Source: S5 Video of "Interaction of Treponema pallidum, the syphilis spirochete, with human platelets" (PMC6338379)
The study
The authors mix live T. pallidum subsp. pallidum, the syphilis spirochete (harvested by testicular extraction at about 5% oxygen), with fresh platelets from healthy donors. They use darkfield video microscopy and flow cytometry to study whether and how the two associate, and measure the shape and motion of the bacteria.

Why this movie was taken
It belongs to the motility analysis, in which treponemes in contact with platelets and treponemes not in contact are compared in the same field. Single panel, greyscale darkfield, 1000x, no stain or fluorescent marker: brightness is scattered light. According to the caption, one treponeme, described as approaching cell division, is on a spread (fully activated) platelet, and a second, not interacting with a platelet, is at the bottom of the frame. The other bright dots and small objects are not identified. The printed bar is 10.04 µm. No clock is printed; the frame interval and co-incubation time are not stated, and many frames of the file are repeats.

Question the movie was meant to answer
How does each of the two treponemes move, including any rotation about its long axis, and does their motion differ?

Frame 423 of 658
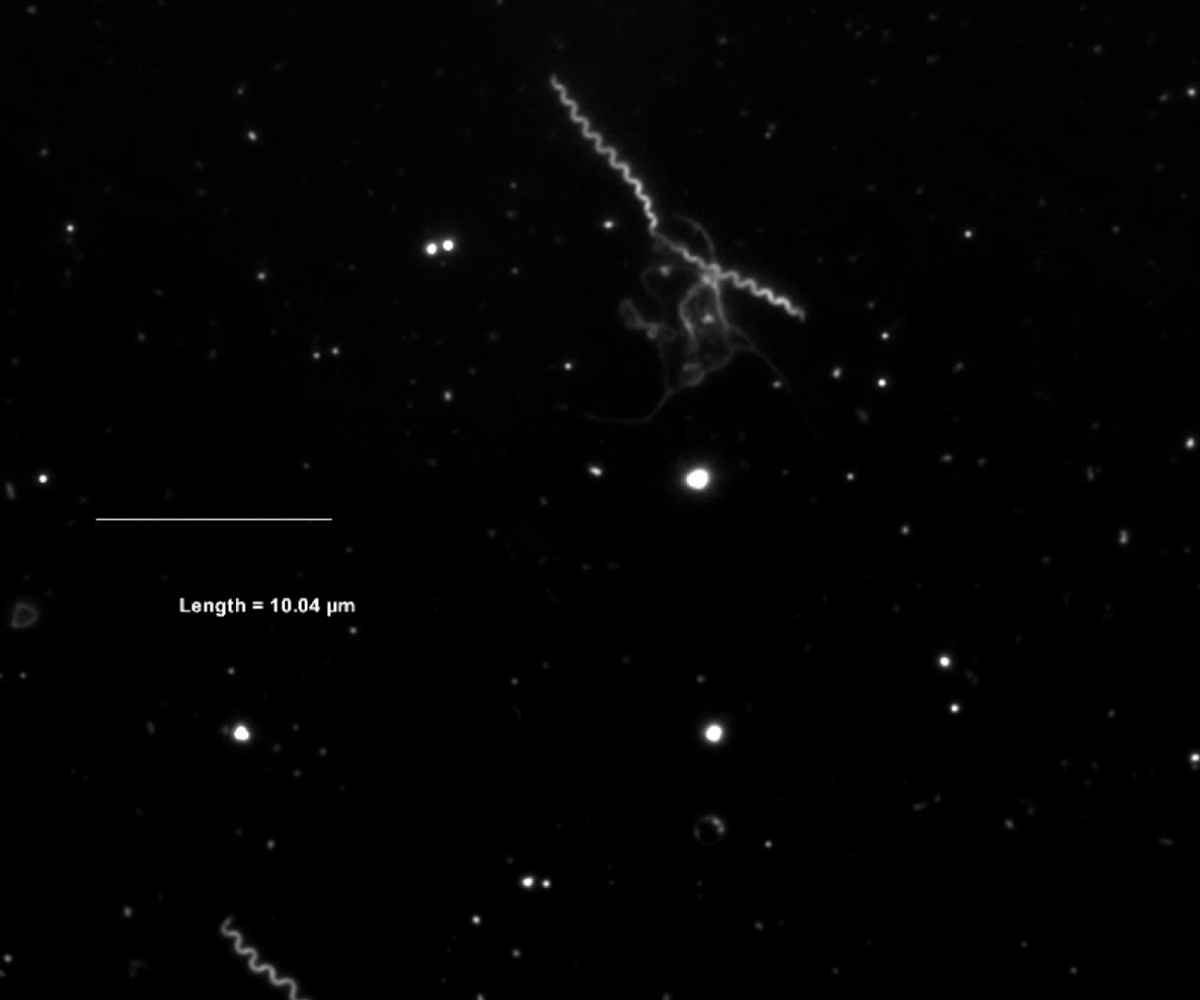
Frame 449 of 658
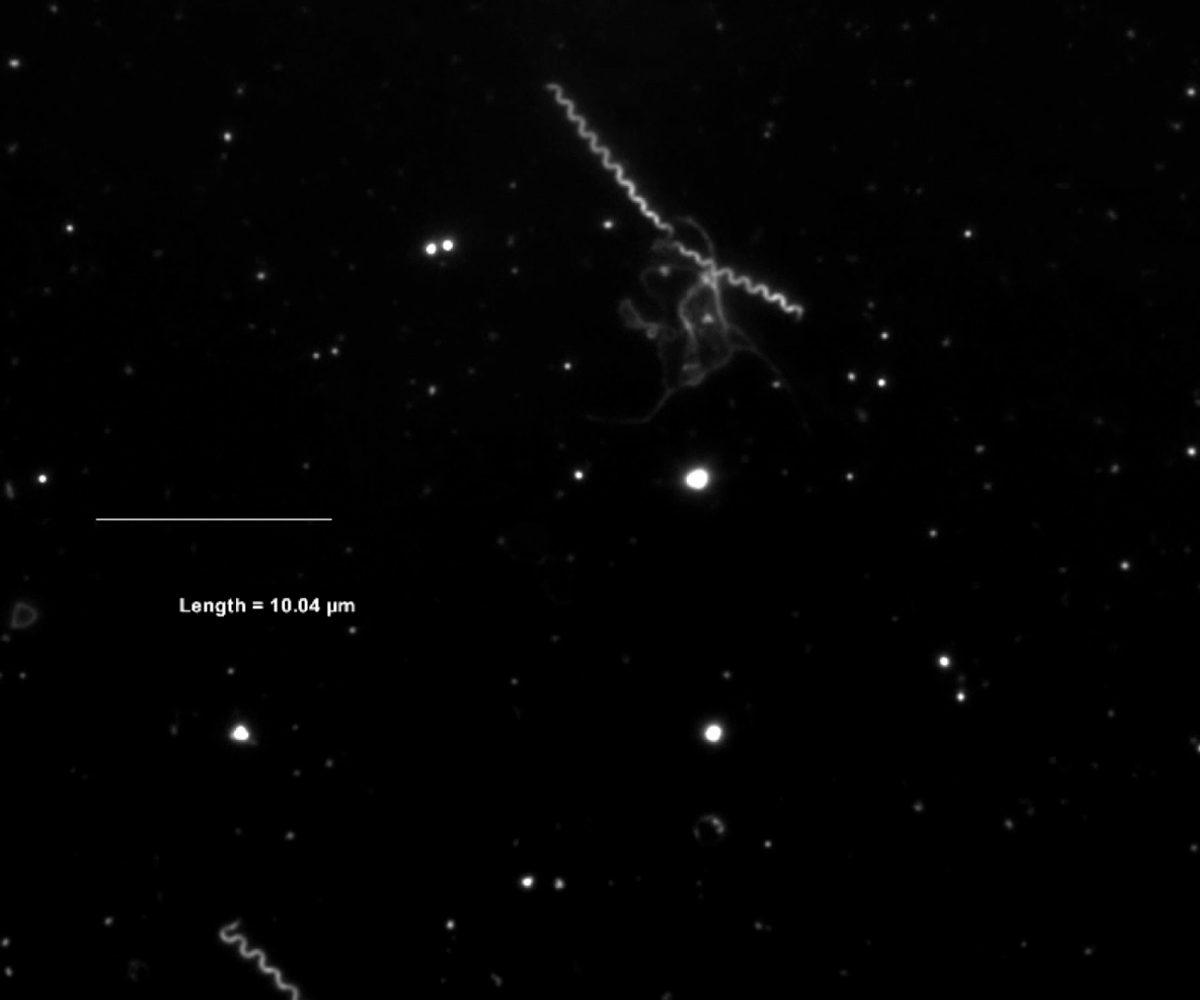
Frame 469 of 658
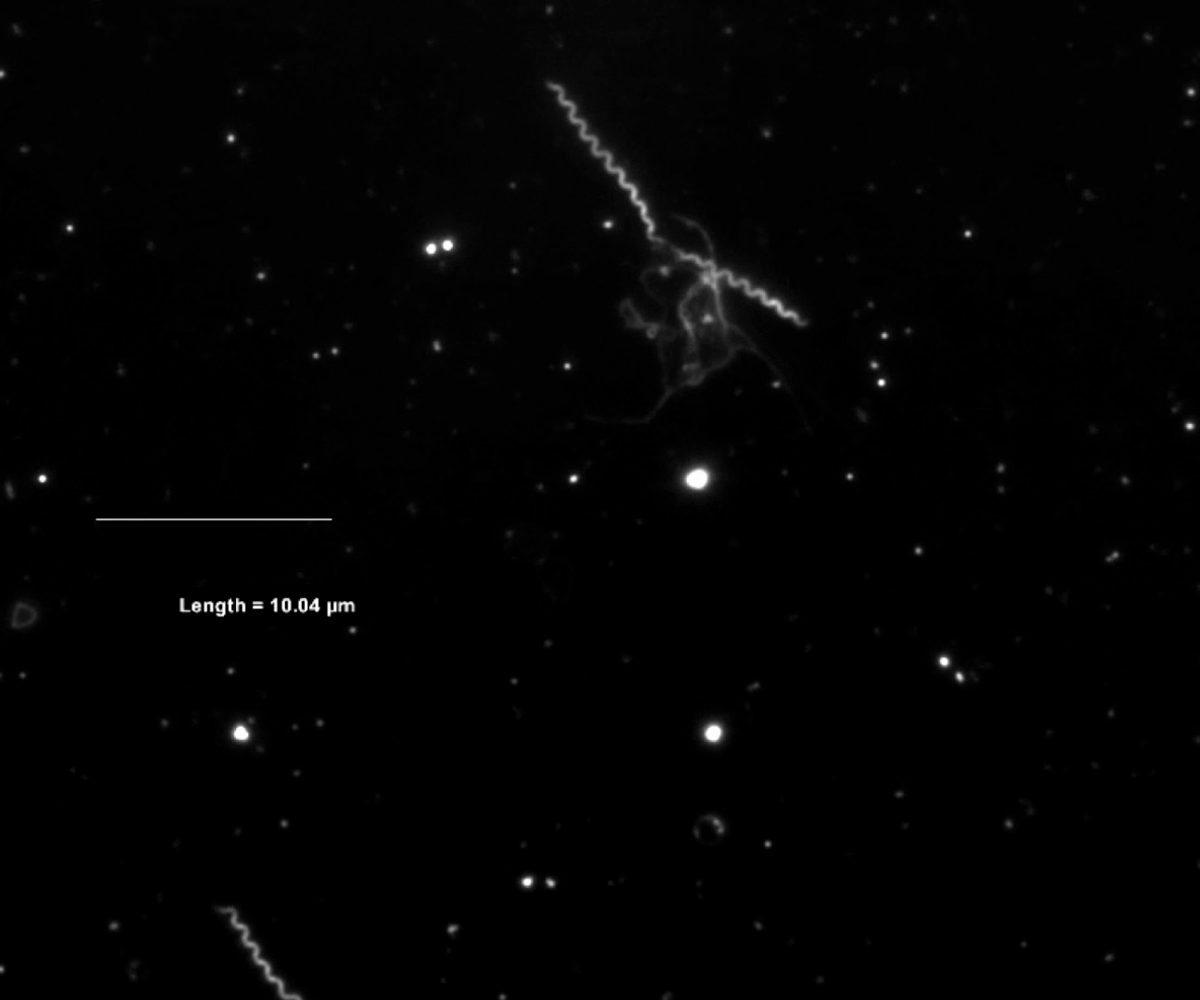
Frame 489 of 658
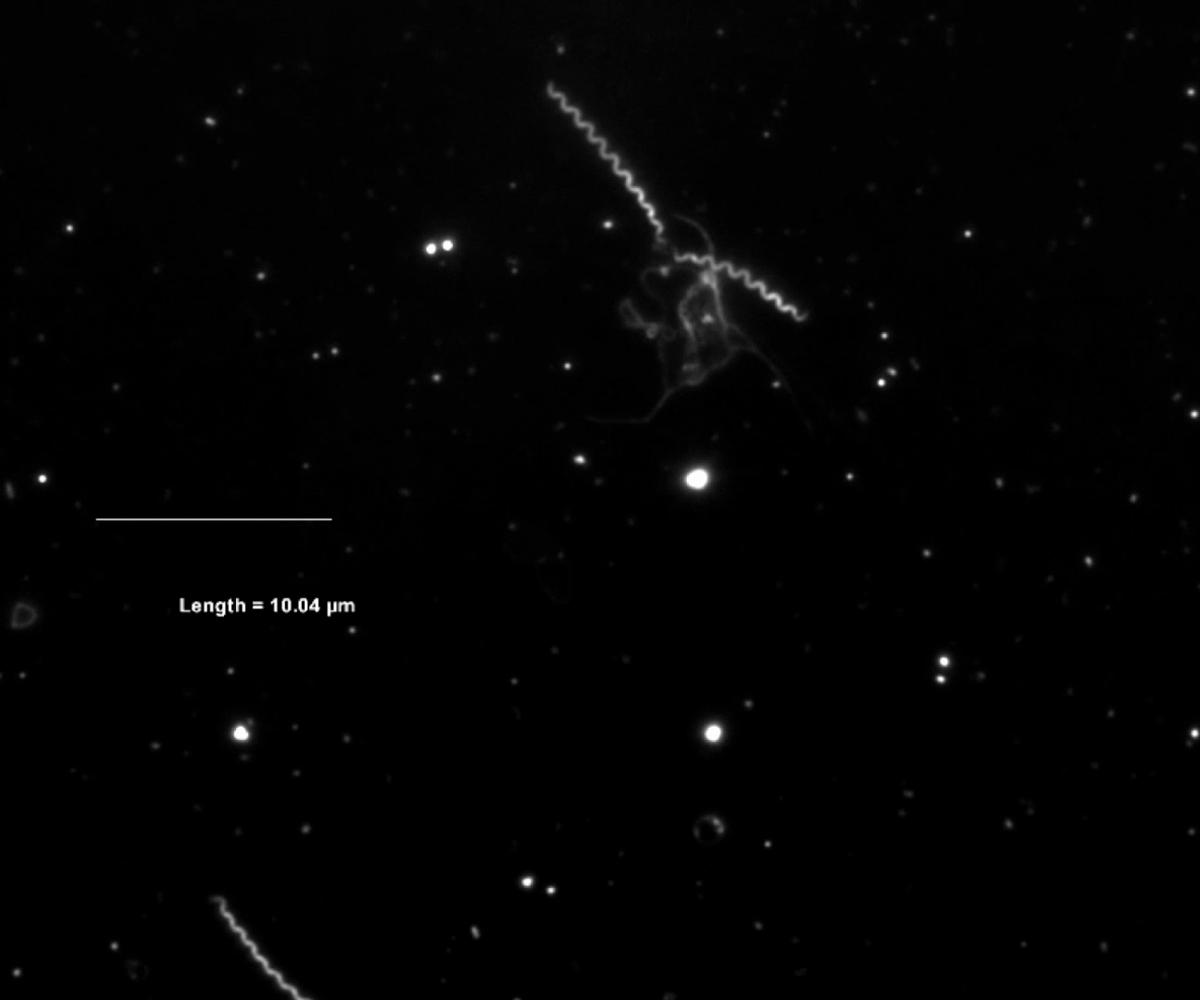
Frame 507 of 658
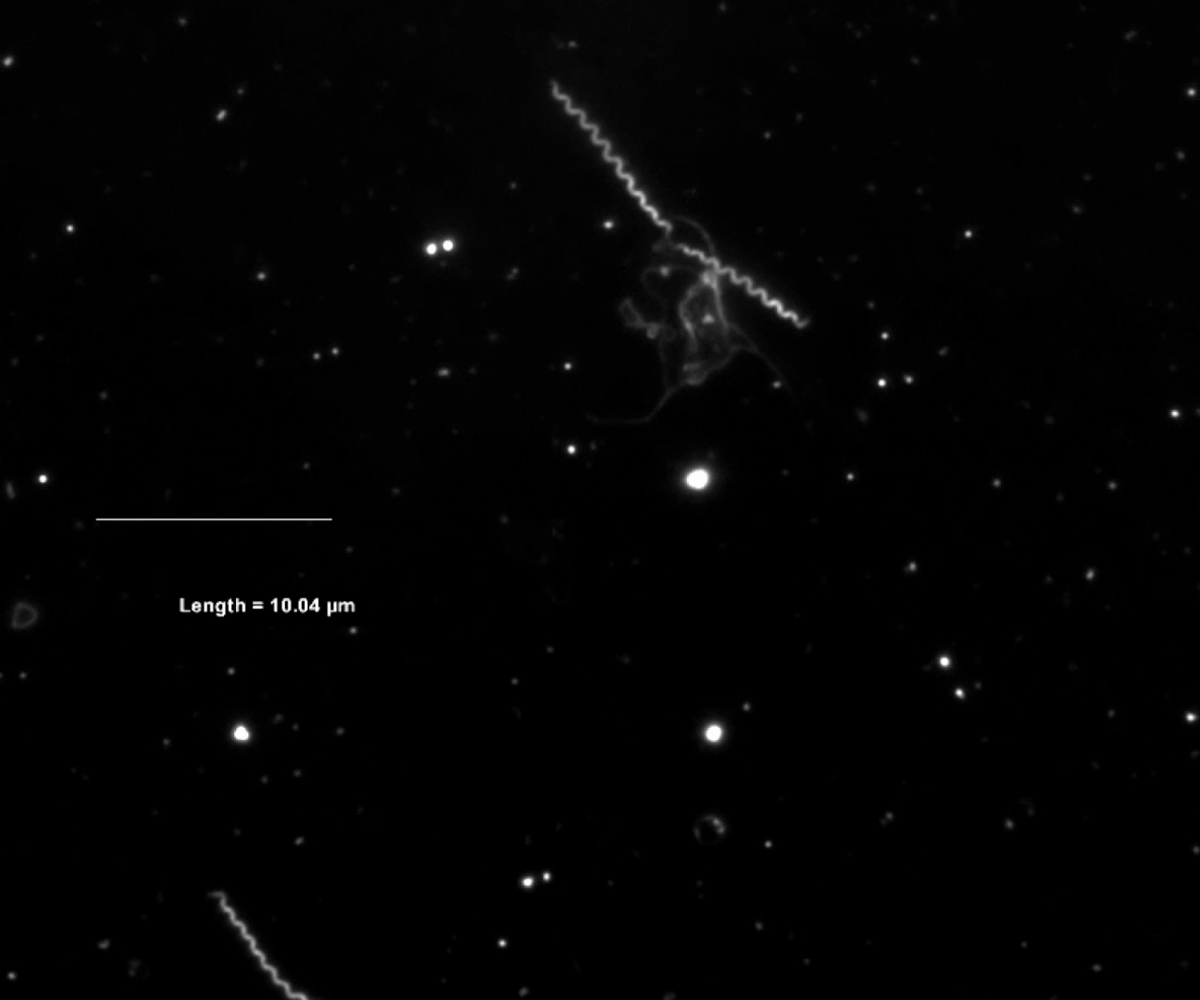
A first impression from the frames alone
An abrupt switch from back-and-forth curling to steady one-way turning, with a changed waveform. Seen: the wide hook flips over and uncurls while the crests keep running away from the tip. The waves then flatten to about half their height and shorten from about 1.0 to 0.8 µm, the end reaches farther out, and continuous waves follow. Inference: a turn completed past a point where the cell had always turned back, which could be a tether released at the hidden end, a motor switch, or a load threshold. Tilt or focus could lower apparent height and could shorten apparent wavelength, but tilt would not lengthen the end's reach. The two states suggest that the cell's helix shape depends on how its flagella turn.

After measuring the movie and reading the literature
Syphilis bacterium's coils tighten when it spins free
In one movie, one syphilis bacterium that had only rocked back and forth, its hooked end always returning to the same side, flipped past that point and began to turn over and over, and within about one turn its coils became about 20% shorter in wavelength and clearly flatter.

First, the limits. This is one switch in one cell (1 of 1 free treponemes in S5). Its far end is outside the frame, there is no third dimension, and none of the other five movies shows the full event. One test went against a simple spring: while the cell rocked, phase did not predict wavelength or amplitude (r≈0.00 and 0.11).

What is seen is clear. From frame 227 to 459 the bottom treponeme makes no lasting rotation. Its coils rock within about 200°, small steps one way and larger steps back, while its hooked end curls into a ring and reopens, always to the same side. Between 459 and 461 the hook flips across. The coils then run away from the tip for about 6.3 turns, with a pause at about 565-600.

The shape changes too. Wavelength falls from about 1.0 to 0.80 µm and projected amplitude from about 0.14 to 0.067 µm; allowing for blur, perhaps 0.19 to 0.12 µm. The change spreads over frames 457-479, about one turn. There is no splice, drift or focus change. Tilt should not lower amplitude and an edge-on flat wave should not shorten wavelength. The one other treponeme in the field turns throughout and keeps 0.86-0.88 µm.

So the observation is confirmed, with corrections: turning is not steady, wavelength later wanders up to about 0.93 µm, and some of the longer reach may be extra body entering view. Turning resumed at about its earlier rate while wavelength averaged 0.849 µm, so rate alone does not set shape.

A block giving way at the visible hooked end is the best reading, about 50%, because the hook flip is the first thing seen. A hidden tether or a motor switch is not excluded. Cause, torque and elasticity are untested.

S2 gives a weak likeness: wavelength near a hooked tip is 0.90-0.95 µm and returns to 0.71-0.78 afterwards. But amplitude there is also high without a hook, and rotation was not measured.

The paper, which I opened, reports compact shape with faster rotation between groups, 0.79 versus 0.86 µm, on and off platelets. It does not, in the parts I read, report a cell changing. What remains new is that one platelet-free cell made a larger change, about 0.2 µm, within about one turn. That flagellar rotation shapes spirochaete bodies is generally accepted, so this is a new case of a known kind and a lead for repeat observation.

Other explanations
1. Release of a hidden-pole tether (first reader's option). FOR: that end is out of frame; more cell may be in view afterwards. AGAINST: the first visible event is the hook flip at the visible pole. About 18%.

2. Flagellar motor switch without a tether. FOR: spirochaete shape can depend on motor rotation (established knowledge); a later pause occurs with no visible snag; rocking phase does not predict shape. AGAINST: crests travelled the same way during the slow half-cycles before the switch, and the turn-backs fall in one bounded range. Not excluded; about 22%.

3. The tip snagging on the cell's own first coil: a form of the best explanation, not separable from sticking to glass.

4. Tilt, focus or lift-off. AGAINST: shortening 1.0→0.8 needs about 37° of tilt, which would defocus one end of a 6 µm segment and would not lower amplitude; the body stays sharp and brightens, fixed objects are unchanged. The tip itself dims, so local lift of the tip is likely. About 6% as the main cause.

5. A flat wave turning edge-on. AGAINST: would not shorten wavelength; rotation would modulate amplitude, whose SD at 490-530 is 0.004 of 0.067 µm. About 4%.

6. Splice or compression: no sign at 457-489.

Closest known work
Nearest paper OPENED: PMC6338379 (source). Same: compact helix goes with faster turning. Differs: it is a between-group average (0.79 versus 0.86 µm) attributed to platelet contact. What is left as new: one platelet-free cell changing by about 0.2 µm within about one turn, at the moment it stops rocking and turns onward. NOT opened, abstract openings only: PMC8837006 (Leptospira motility review; says rotation of periplasmic flagella is believed to transform or roll the cell body), PMC7065911 (Leptospira flagellar supercoiling), PMC13720188 (T. pallidum interaction behaviours in human epithelial co-culture; could describe similar motion). Harman et al., ref 44 of the source on free T. pallidum, was not returned by the searches and not checked. Four searches (34-37) returned no such report; coverage is limited, so absence from print is not established.

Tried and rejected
Splice, drift, focus and saturation checks found no artefact at the event. Went against my reading: rocking phase does not predict wavelength or amplitude (r≈0.00, 0.11), weak later rate-wavelength link (r=0.32), wavelength 0.849 after turning resumed, and S2 amplitude also high without a hook. Inconclusive: skeleton contour length, broken by closed loops and depressed by blur. Discarded: S2 whole-arm fit before frame 180, which fitted platelet material; bound cell's lower arm in S5, r2 0.2-0.4; S6 lone cell, whose shape changes with tilt and focus.

